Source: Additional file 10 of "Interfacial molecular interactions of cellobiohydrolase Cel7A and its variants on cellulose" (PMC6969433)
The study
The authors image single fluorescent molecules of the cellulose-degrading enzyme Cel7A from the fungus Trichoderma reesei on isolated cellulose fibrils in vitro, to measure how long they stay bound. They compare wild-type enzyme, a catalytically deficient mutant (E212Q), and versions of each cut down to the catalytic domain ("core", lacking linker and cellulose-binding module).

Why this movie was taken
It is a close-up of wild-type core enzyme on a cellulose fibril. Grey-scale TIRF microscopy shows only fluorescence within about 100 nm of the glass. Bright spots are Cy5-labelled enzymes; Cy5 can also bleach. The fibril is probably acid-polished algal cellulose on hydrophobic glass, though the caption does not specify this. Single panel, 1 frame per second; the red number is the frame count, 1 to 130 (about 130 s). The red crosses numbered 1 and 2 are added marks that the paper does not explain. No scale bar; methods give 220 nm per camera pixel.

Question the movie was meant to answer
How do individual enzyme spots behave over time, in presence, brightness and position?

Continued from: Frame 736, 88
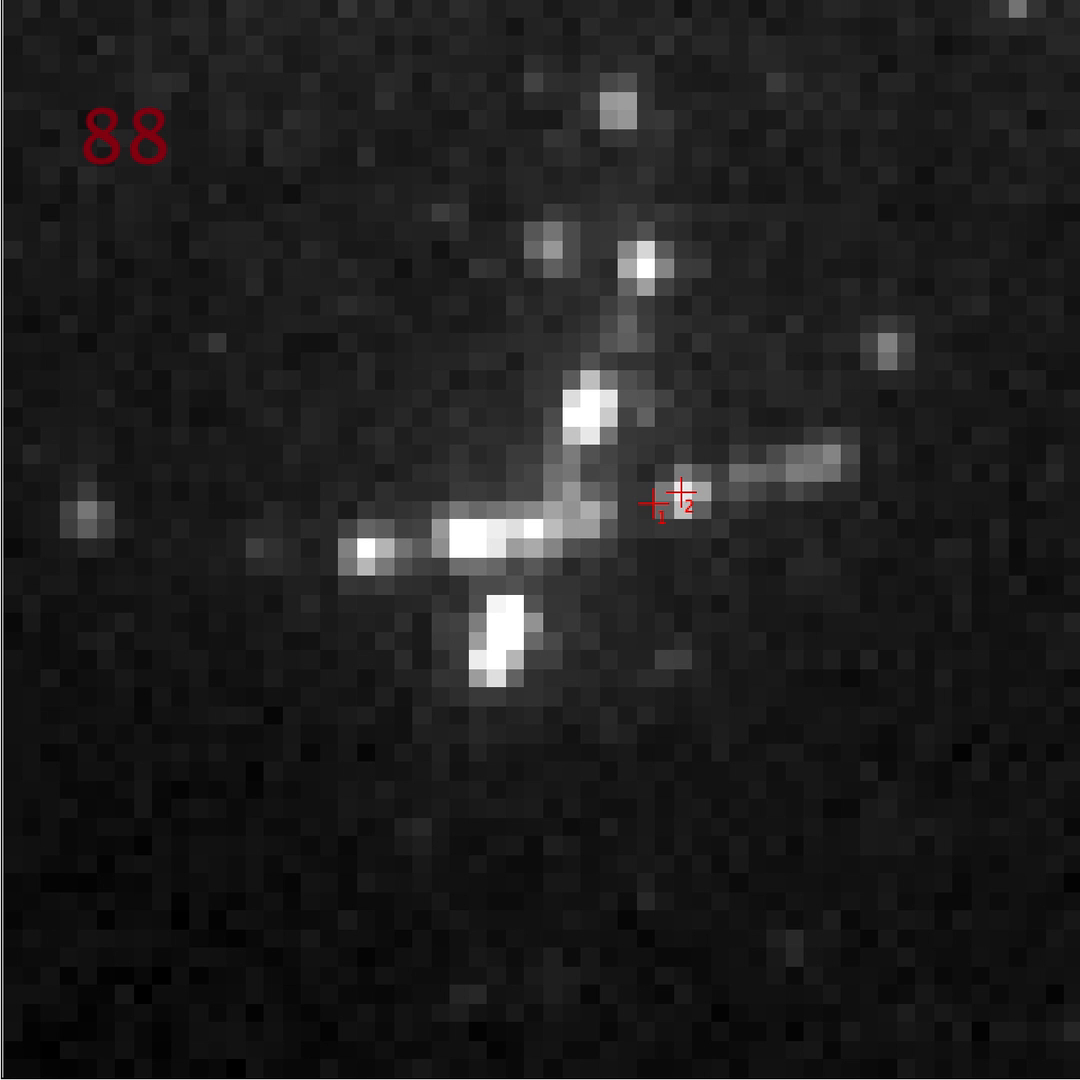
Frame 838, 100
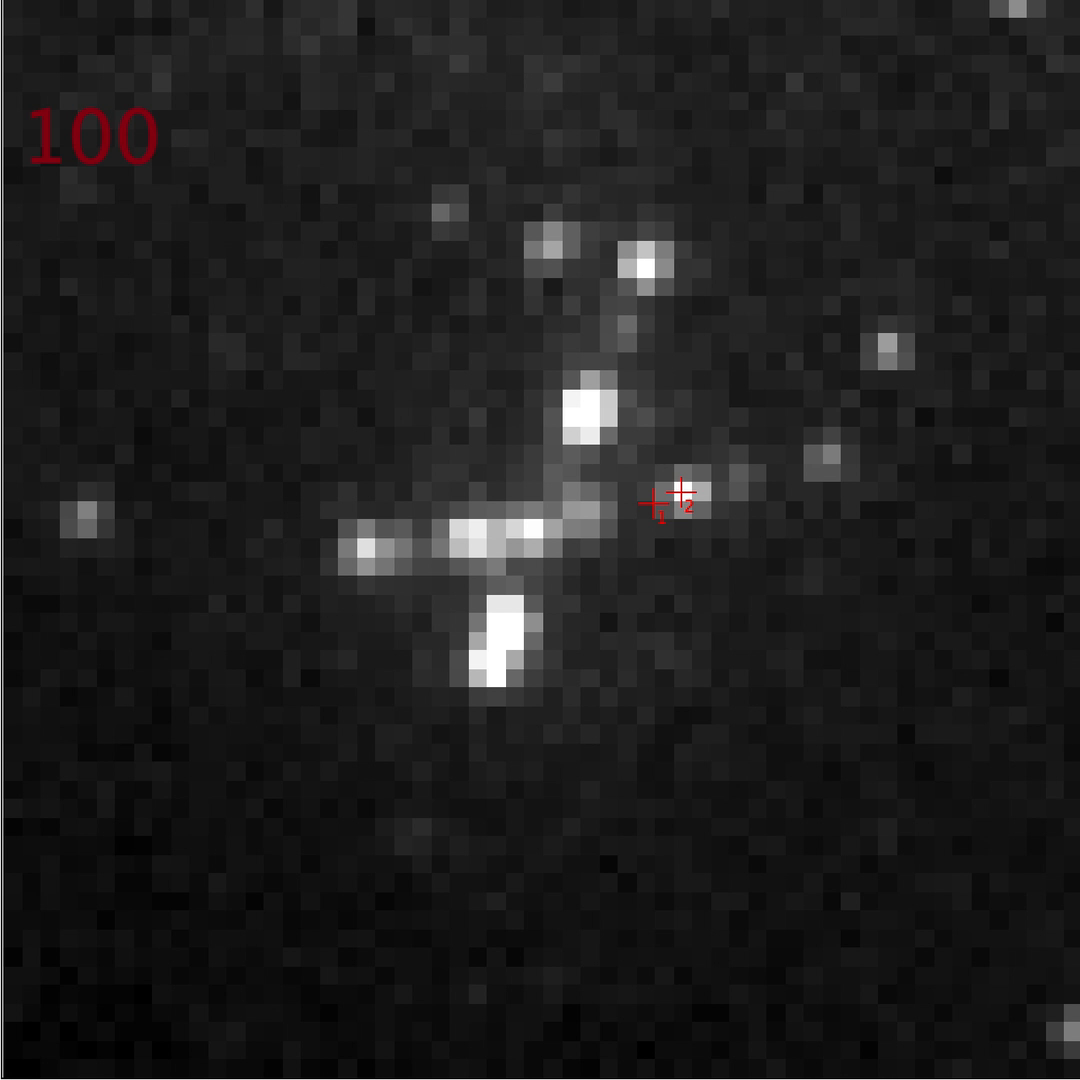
The enzymes that drew a faint line along the presumed fibril beyond mark 2 do not keep their hold. The line has largely gone by 89 s and wholly by 90 s, leaving mark 2's dim neighbour and the outlying spot, which flicker but persist to 100 s. So the gap was probably lit by a brief visit, such as loosely bound or sliding enzymes or a fibril end lifting near the glass, while the two fixed sites retain enzyme more firmly.

A second brief visit shows in the link between the band's junction and the crossing cluster, at the place where the 46 s surge was strongest: it flares at 97 s for one second, too fast for delivery by processive cutting. The band's middle also brightens over 96-98 s and falls back at 99 s, while its outer end declines gradually to 100 s, so neither change looks like travel.

Mark 2's enzymes lose signal at 88-89 s and flicker after that, but the centre of their signal has stayed within a few tens of nanometres for some 70 s, which strengthens the case for stalling or exchange at one site. The enzymes gained past the crossing cluster at 78 s also hold, now for 22 s. The most distant spot switches off by 89-90 s, returns by 93-94 s and is gone again by 97 s, again fitting blinking or rebinding.

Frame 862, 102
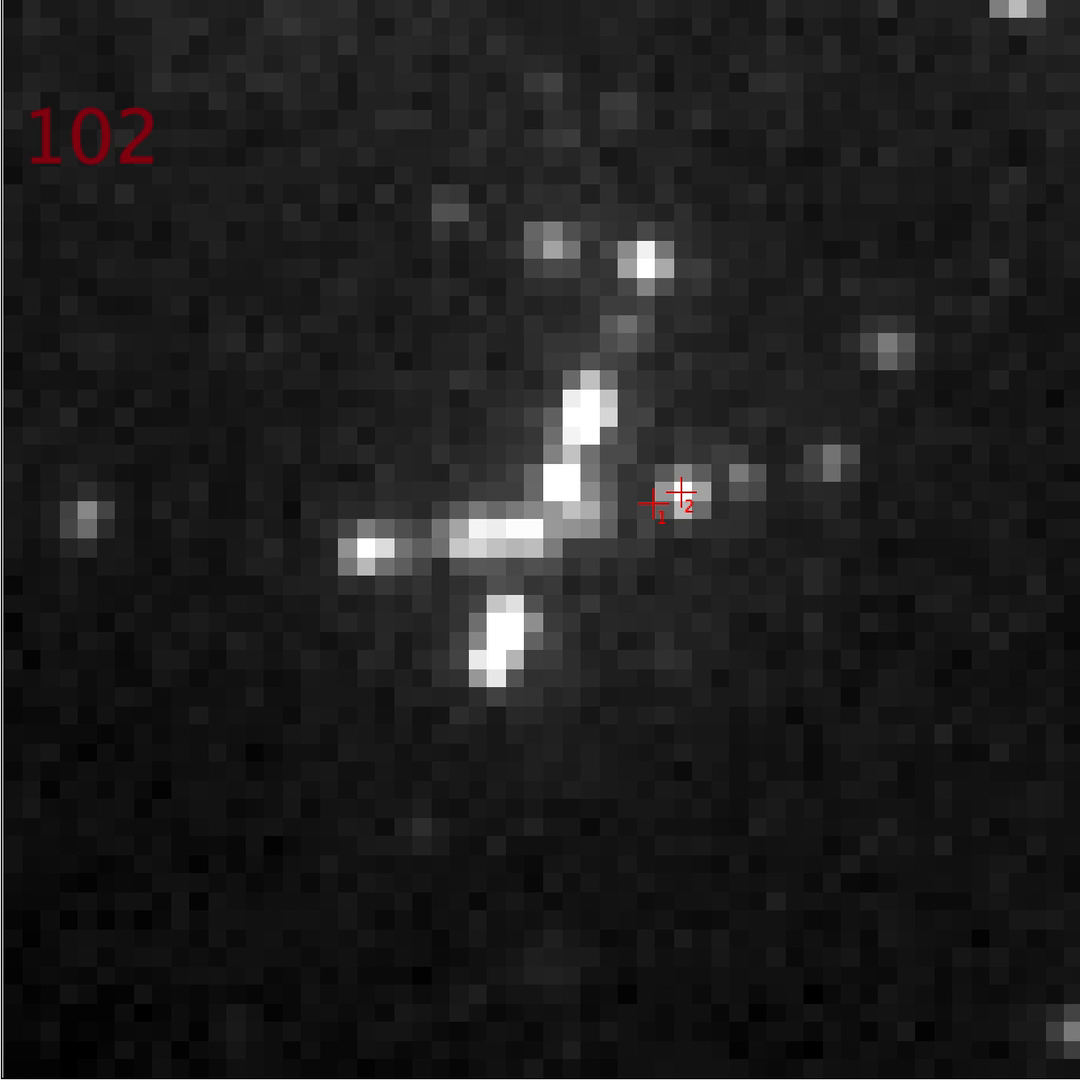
Enzyme signal builds rapidly at one site in the link between the band's junction and the crossing cluster. The link is faint at 100 s, clearly brighter at 101 s and rivals the cluster by 102 s. One or more enzymes probably bound there in succession, or a multi-dye cluster landed partway through the 101 s frame; dark Cy5 recovering would look similar. A hop from the adjacent cluster is possible, since its signal is near the display's ceiling and could hide a modest loss, but processive cutting would cover only about 10 nm in 2 s.

The gain sits at nearly the same place as the 46 s and 97 s flares, so this point may be a favoured landing site, or hold a dye that recovers repeatedly. It is compact, and the junction beside it hardly changes, which favours local binding over a swinging fibril without excluding it. Whether it outlasts those flares will test how firmly these enzymes hold.

The band's middle brightens modestly while its outermost stretch does not. The enzymes at mark 2 begin to brighten at 102 s without moving, and those gained past the crossing cluster stay held.

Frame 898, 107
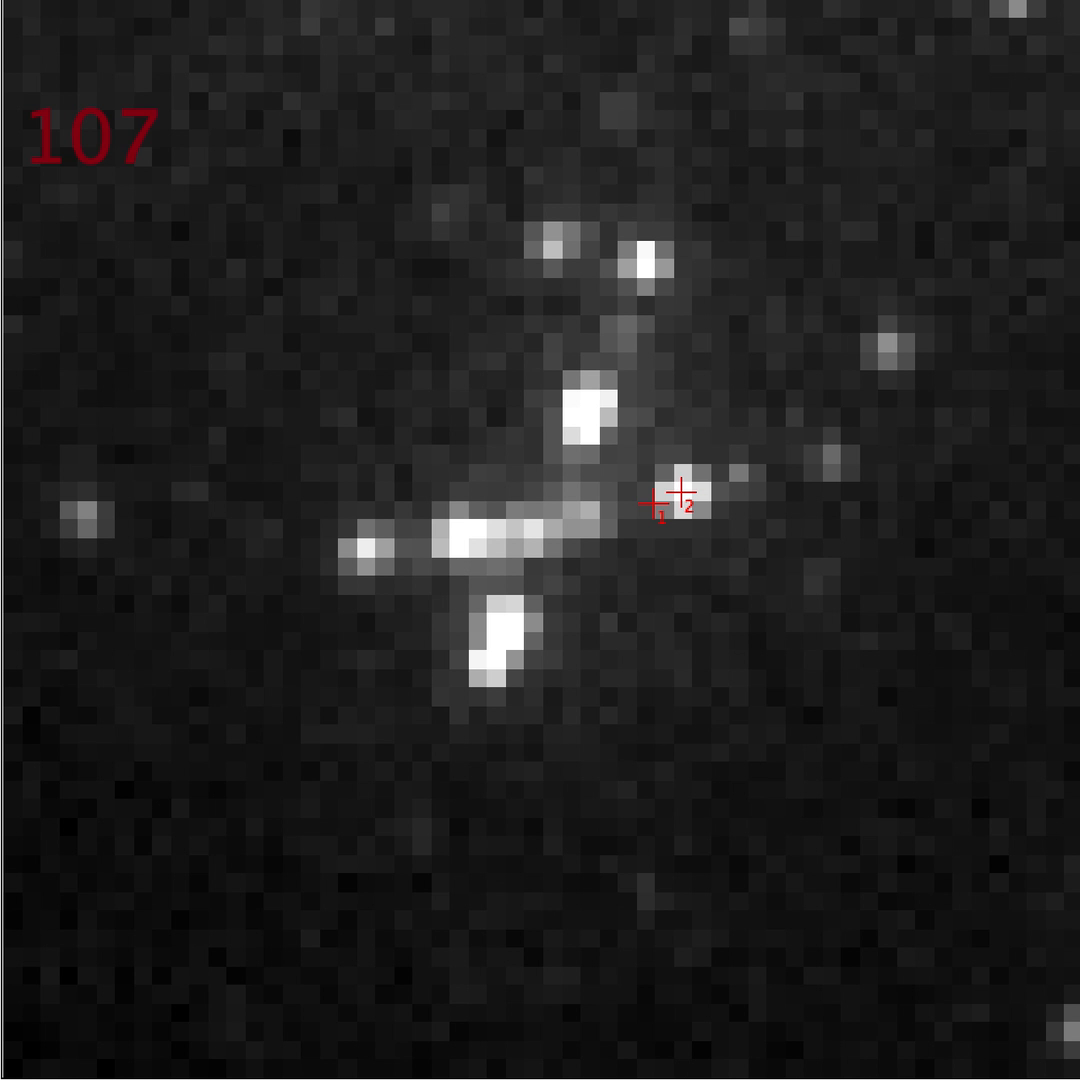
Mark 2 gains enzyme or recovered dye as the visitors to the link leave. Mark 2 rises sharply from 101 to 103 s without moving and stays bright through 107 s, so this long-held site can still take up more enzyme. In the link, the compact signal is still strong at 103 s, drops sharply by 104 s to a dim, more spread-out remainder and is almost lost by 107 s. A bright stay of only 2-3 s, little longer than the earlier flares there, points to a weak hold, with loss by release, bleaching or blinking. Mark 2 brightens before the link falls and the band does not brighten as it falls, so transfer is unlikely; a hop to the crossing cluster could be hidden by that cluster's brightness.

Along the band, the outer end steps up at 106 s and stays up at 107 s, while the inner stretch dims a little. The change spans about half a micrometre within a second or two, so local gains and losses explain it better than processive cutting.

Beyond the crossing row, a dim enzyme joins the flickering spot at 103 s and is still beside it at 107 s, while the isolated spot that faded at 88 s and later returned weakens again. The outlying spot beyond mark 2 dims from 105 s. Both crossing clusters keep their places.

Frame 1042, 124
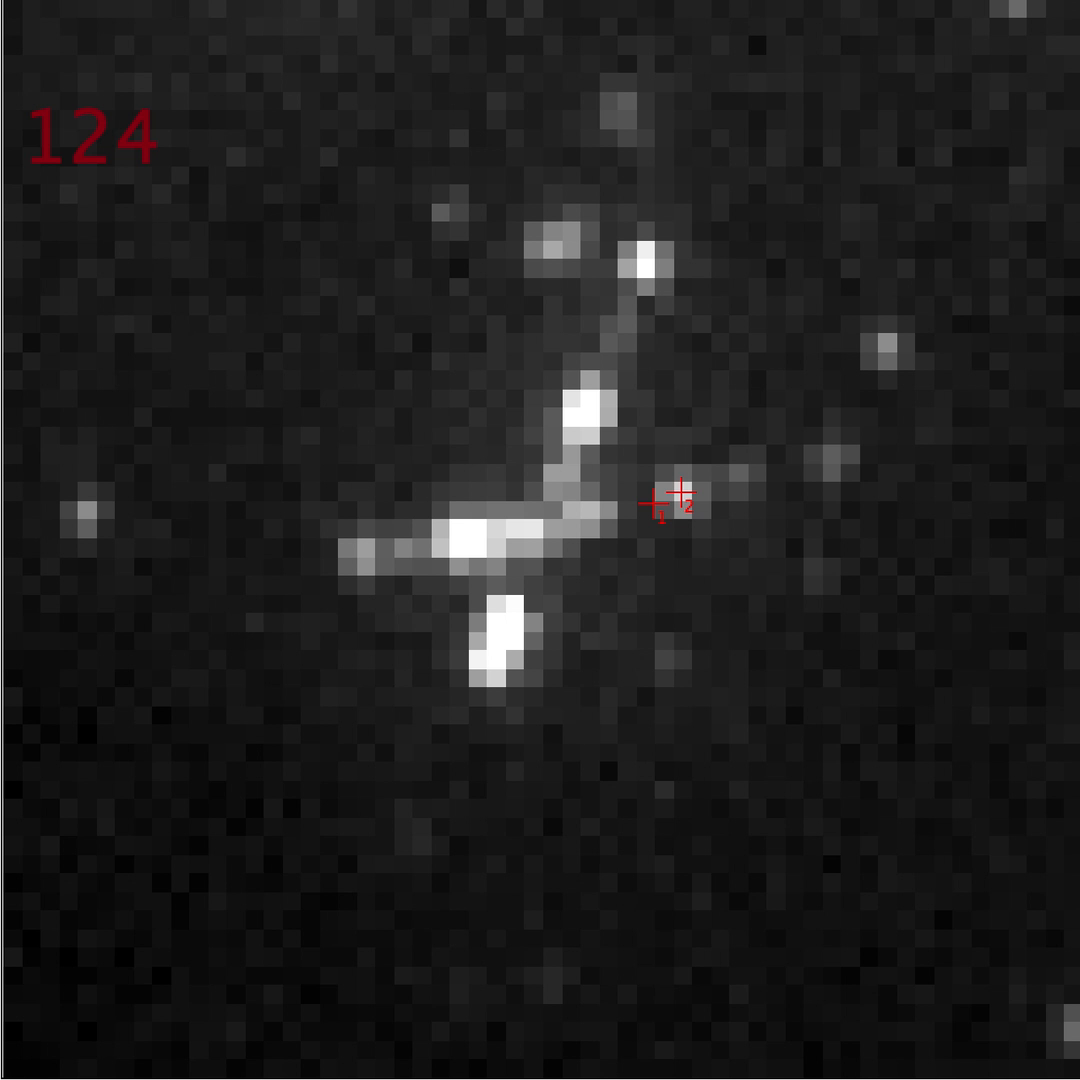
The Cel7A cores keep a fixed set of sites occupied while the amount of lit enzyme at each rises and falls. At mark 2, signal dips at 109 s, is strong from 110 to 121 s, then falls sharply by 124 s without a shift. Over about 95 s here the centre of the signal has strayed by only some 30 nm, less than the 39 nm of one average run (PMC8390518). Stalling or exchange at one site is therefore the better reading, though one member's short run could go unseen.

The link flares again for about a second at 114 s, at the same place as before, so brief visits or dye recovery recur there; it then stays weakly lit to 124 s. The band's outlying end spot, long steady, brightens at 115-116 s and then loses about 40% of its former signal by 120 s without regaining it, by release or bleaching. The outer end of the band keeps the higher level reached at 106 s. The crossing cluster between the link and the 78 s gain shrinks by 112 s and does not fully recover, probably by release or bleaching. That gain has held about 46 s at a nearly constant level, and a faint continuous line toward the cluster strengthens the case for one fibril.

The most distant spot brightens around 111-112 s and again at 120-122 s, again fitting blinking or rebinding.

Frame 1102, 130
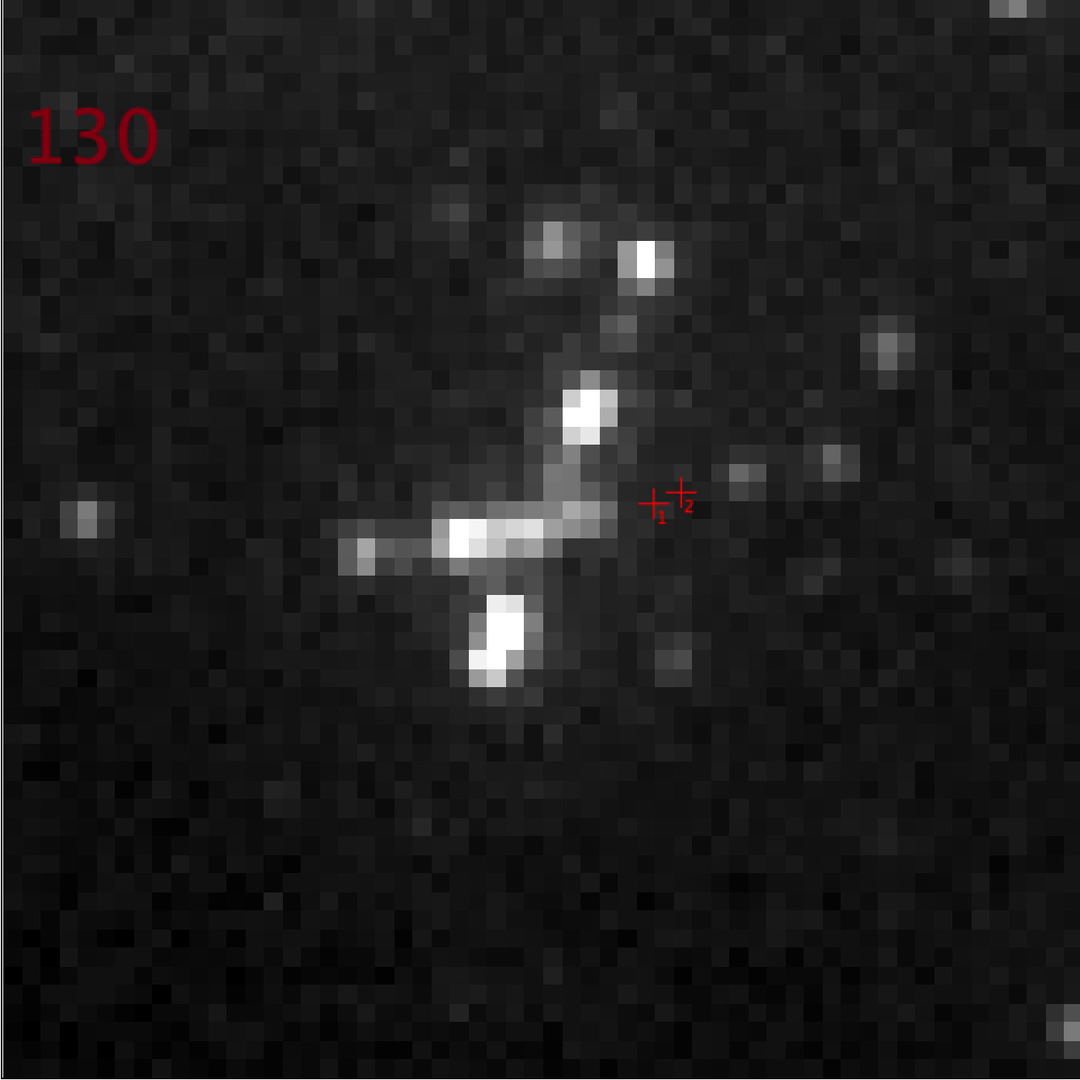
The enzymes at mark 2 finally give up their signal. After the drop at 124 s, a dimmer remainder persists at 125 s, falls nearly to background by 126 s and stays dark through 130 s. Losing signal in at least two sharp falls fits a group shedding its last dyes, by release or Cy5 bleaching; a long dark state is possible, since only about 4 s of darkness are recorded. The site was occupied for about 95 s without a resolvable shift, and its neighbour along the presumed fibril remains. The outlying spot beyond brightens modestly at 126 s, but flicker of this size is common there, so it is weak evidence for a hop.

Elsewhere, the band, both crossing clusters and the 78 s gain (now held about 52 s) remain. The most distant spot dims at 126 s, partly returns and nearly vanishes by 130 s, extending its blinking or rebinding pattern. Across this movie, long-held sites and brief visitors coexist, while resolvable processive travel is never clearly seen.

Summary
Cel7A's catalytic domain grips cellulose through its tunnel-shaped active site; from other work, it threads in a chain end and cuts as it advances, and most bound molecules are static at any moment (PMC8390518). In this movie, core enzymes without a cellulose-binding module mark what are probably two crossing fibrils. From 1 to 130 s, the band and the two clusters of the crossing row stay occupied, though their brightness varies. The group at mark 1 partly fades at 24 s; between 28 and 29 s its remaining signal goes and similar signal appears almost 0.4 µm away at mark 2, which stays lit until 125 s without resolvable movement. At 77-78 s, enzyme signal jumps on the crossing row's line and lasts to the end, at least 52 s. Other signals are brief: near the band's junction at 34-35 s, in the link at 46, 97, 101-103 and 114 s, and beyond mark 2 at 86-88 s. Together these suggest a few firm sites and many short visits, with Cy5 blinking and bleaching mixed in.

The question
The movie answers this partly. Presence is clearest: some sites stay lit throughout (compare 1 and 130 s), some for tens of seconds (mark 2, 29-125 s), others for only a few (link, 101-103 s). Brightness often changes abruptly, as at mark 2 (up at 102-103 s, down at 124-126 s) and in the 77-78 s gain, which fits several dyes per spot. Position is mostly fixed: mark 2's centre strays by only about 30 nm in 95 s. The one clear candidate shift is mark 1 to mark 2 within about a second, over 100 times too fast for cutting. The movie cannot separate release from bleaching or blinking, follow individual enzymes in crowded spots, or show whether held enzymes are cutting. Holding still need not involve cutting: in a companion movie of the inactive E212Q core, about 93% of bright sites are still lit 95 s later, against 84-87% in three active-core movies.

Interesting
First, signal leaves mark 1 as similar signal appears at mark 2. A hop or slide of a core cluster fits the timing and brightness best; coincident loss and binding is not excluded. I am sure of the sequence, not of its cause. Two-colour enzyme mixtures and faster frames would show whether the same colour mix moves.

Second, the most distant spot beyond the crossing row repeatedly goes dark and returns at nearly the same place. It could be a favoured binding site, such as a defect or chain end, or simply a blinking dye. The recurrence is clear; the site's nature is unknown. Washing out free enzyme should stop rebinding but not blinking; a second dye would help.

Third, one place in the link flares four times for 1-3 s each, and a line beyond mark 2 lights at 86-88 s. This could mean a favoured landing site, surface diffusion, blinking or loose fibril moving toward the glass. Loose fibril is realistic, since a fibril tip in a companion movie shifts by about 0.2 µm within a few seconds, but the link's compact flares look more like local binding. My confidence in any one is low. A separately labelled fibril would reveal its motion, and E212Q core would test whether catalysis is needed.

